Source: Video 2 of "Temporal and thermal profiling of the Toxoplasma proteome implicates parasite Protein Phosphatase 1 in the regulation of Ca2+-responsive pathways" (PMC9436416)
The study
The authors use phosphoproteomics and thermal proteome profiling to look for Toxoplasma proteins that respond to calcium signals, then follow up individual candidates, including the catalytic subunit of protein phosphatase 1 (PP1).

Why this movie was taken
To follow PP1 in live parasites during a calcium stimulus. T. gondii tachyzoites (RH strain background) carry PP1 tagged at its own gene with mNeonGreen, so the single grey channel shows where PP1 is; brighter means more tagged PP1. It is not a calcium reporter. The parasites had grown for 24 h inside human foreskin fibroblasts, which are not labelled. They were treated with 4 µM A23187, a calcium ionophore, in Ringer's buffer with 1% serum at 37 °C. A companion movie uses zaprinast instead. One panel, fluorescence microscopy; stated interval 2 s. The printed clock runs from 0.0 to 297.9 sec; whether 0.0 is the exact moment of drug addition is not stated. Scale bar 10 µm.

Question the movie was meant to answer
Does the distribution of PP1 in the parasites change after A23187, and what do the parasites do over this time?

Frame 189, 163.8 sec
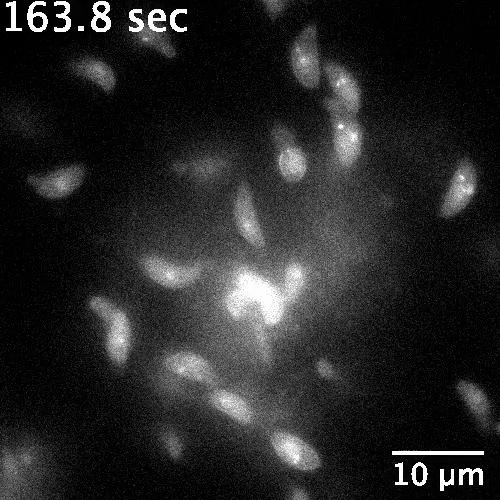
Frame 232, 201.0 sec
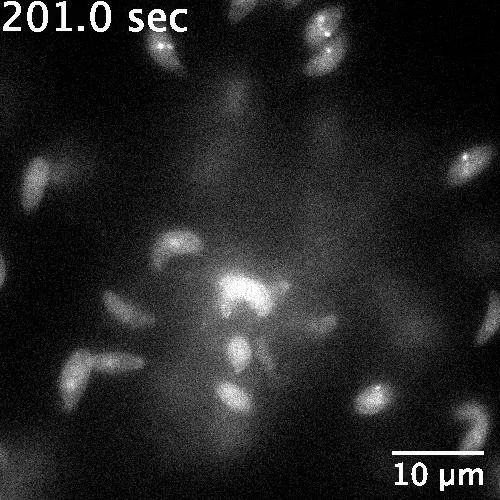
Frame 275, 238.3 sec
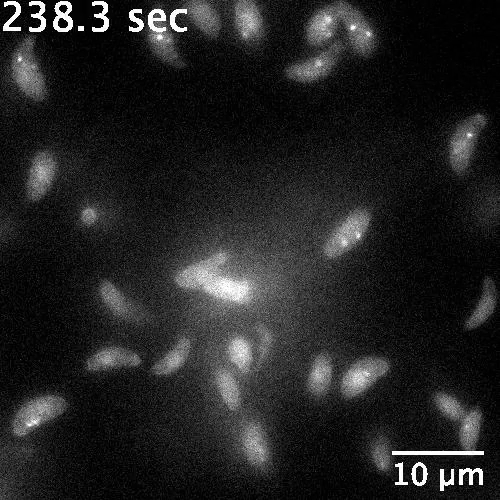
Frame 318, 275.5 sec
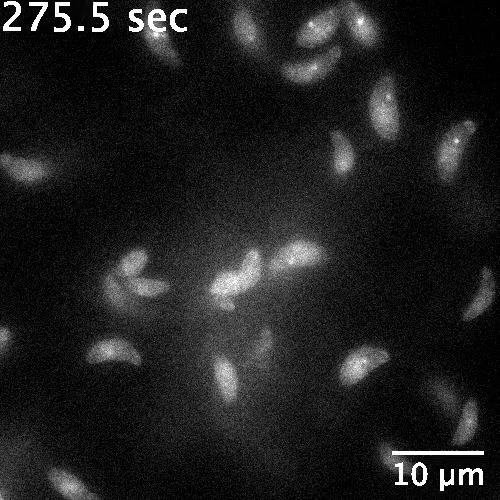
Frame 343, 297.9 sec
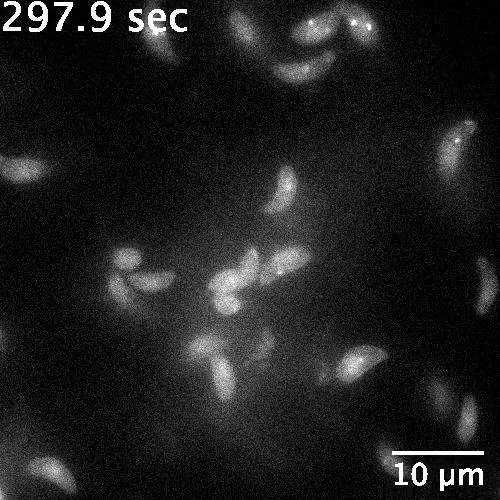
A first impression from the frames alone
Hollow PP1 pattern at a narrow end persists for about a minute in a resting parasite. Frames: this parasite keeps a curved narrow end with a darker interior and brighter edge in successive frames from about 235 to 298 s, while mid-body PP1 stays bright and filled. The persistence argues against noise or a moment of focus. Rings in end-on parasites in the notes (171.3, 204.8 s) fit the same geometry. Established: the apical region has an inner membrane complex cap and is full of secretory organelles. Inference: PP1 may be bound at the cap, or cytosolic PP1 may be squeezed outward by rhoptries and micronemes. The first would place a phosphatase beside the motility machinery.

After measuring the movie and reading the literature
Phosphatase rim at parasite tip after ionophore egress
After an ionophore drives Toxoplasma out of its host cell, tagged phosphatase PP1 forms a hollow rim or bright cap at one narrow end in 3 of 9 measurable parasites, at the front end where direction could be checked; whether PP1 is bound there or merely pushed outward by organelles is untested.

The decisive control, free mNeonGreen in the same state, does not exist in this paper's movies, and the GCaMP movies are too coarse to replace it. So the pattern can be established here, but not its cause.

Toxoplasma's front tip carries the conoid and a membrane cap, and is packed with secretory organelles. The first reader saw PP1 as a hollow rim at a narrow end in an ionophore-treated parasite. The description fits two crescents. The upper-right one (A) shows the rim clearly; the lower-right one (B) fails the test.

In A, with pixels chosen on half the source frames and measured on the other half, the rim is 1.36 times the lumen (9 of 10 frames above 1) and 0.66 of mid-body brightness. A terminal peak is present at that end and essentially absent at the other. Across the field, 3 of 9 usable extracellular parasites show a terminal peak at one end and none at both; 6 of 9 do not pass. In two parasites motion identifies the end: A drifted toward its hollow end, and an end-on ring at 204.8 s was followed by a parasite gliding off rimmed end first. The end is therefore apical where it could be tested.

Cause is open. Organelles alone would hollow the tip, but a rough blur model makes that rim too dim for A; about twofold extra PP1 in the tip shell plus half exclusion fits. The model assumes tip shape and depth of field.

The source paper reports PP1 rising at the apical cap and pellicle with zaprinast and says ionophore 'failed to induce the same relocalization patterns'. Its ionophore panels end at 2:15, as egress begins. Before egress I agree by eye. The rims here belong to the extracellular period. In A the rim is undetectable at 160-205 s and present from 209 s, but the tip edge sharpened at that step, so A may have tilted into focus. Video 1 gives a similar share, 2 of 6 extracellular tracks, one doubtful. Nothing here shows that ionophore causes the rim; untreated extracellular parasites might look the same.

I score it as a new case of a known kind. Apical PP1 is published for Toxoplasma with zaprinast (PMC9436416) and for Plasmodium ookinetes (PMC8213788). What is left as new is a front-end rim or cap in a minority of parasites in a movie for which the text reports no equivalent change. Next test: PP1-mNG against free mNG with an apical cap marker in unstimulated, zaprinast and ionophore-treated extracellular parasites.

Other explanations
1. Organelle exclusion alone: soluble PP1 in a thin layer around rhoptries, micronemes and conoid. For: ring and rim geometry; dim narrow ends; needs no relocalization. Against: A's rim brighter than the model allows. About 0.4; not excluded.
2. Tip bulb, bleb or extruded conoid of unusual shape. For: slight neck in A; ionophore extrudes the conoid (established knowledge). Against: shape kept over 80 s. About 0.1.
3. Noise, focus or compression only. For: onset coincides with a sharper tip. Against: cross-validated, one end only, 0 of 9 at both ends. Below 0.05 for the pattern; likely enough for the onset time.
4. Basal end. Against: motion in two parasites. About 0.03.

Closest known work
PMC9436416 (source, passages read): nearest. Same protein and same place with zaprinast; says ionophore did not reproduce it. Left as new: one-ended PP1 rim or cap in 3 of 9 extracellular parasites in the ionophore movie, without proof that ionophore causes it.
PMC8213788 (Plasmodium PP1-GFP, apical passages read): PP1 at nascent apical end through ookinete differentiation; different genus, stage, no drug.
PMC11414933 (TgPP1 2024, passages read): fixed intracellular parasites, mainly nuclear plus cytoplasm; cites the source for apical relocalization.
PMC8822341, PMC8546650, PMC7275706 (abstract openings only): apical cap concentrates ERK7 via AC9/AC10.
No paper found in 6 searches describing an apical PP1 rim after A23187.

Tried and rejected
First both-ends survey: pooled detections, ends misassigned, wide-end mean pulled up by outliers (narrow/wide mean 0.093/0.114); replaced by the tracked count. Tracked version missing A (1 of 3 and 1 of 6) discarded because it failed its visible positive. The thresholds in a check were loosened afterwards to recover A, so the count is exploratory. GCaMP movies as soluble-reporter control: too coarse. Intracellular A23187 vacuoles: by eye no caps like zaprinast, agreeing with the authors; no matched measurement. Zaprinast intracellular tips, hand-picked: 2 of 4 rose clearly, 2 slightly or late. Ring cited at 171.3 s: only a small bright object at sheet scale, not verified.

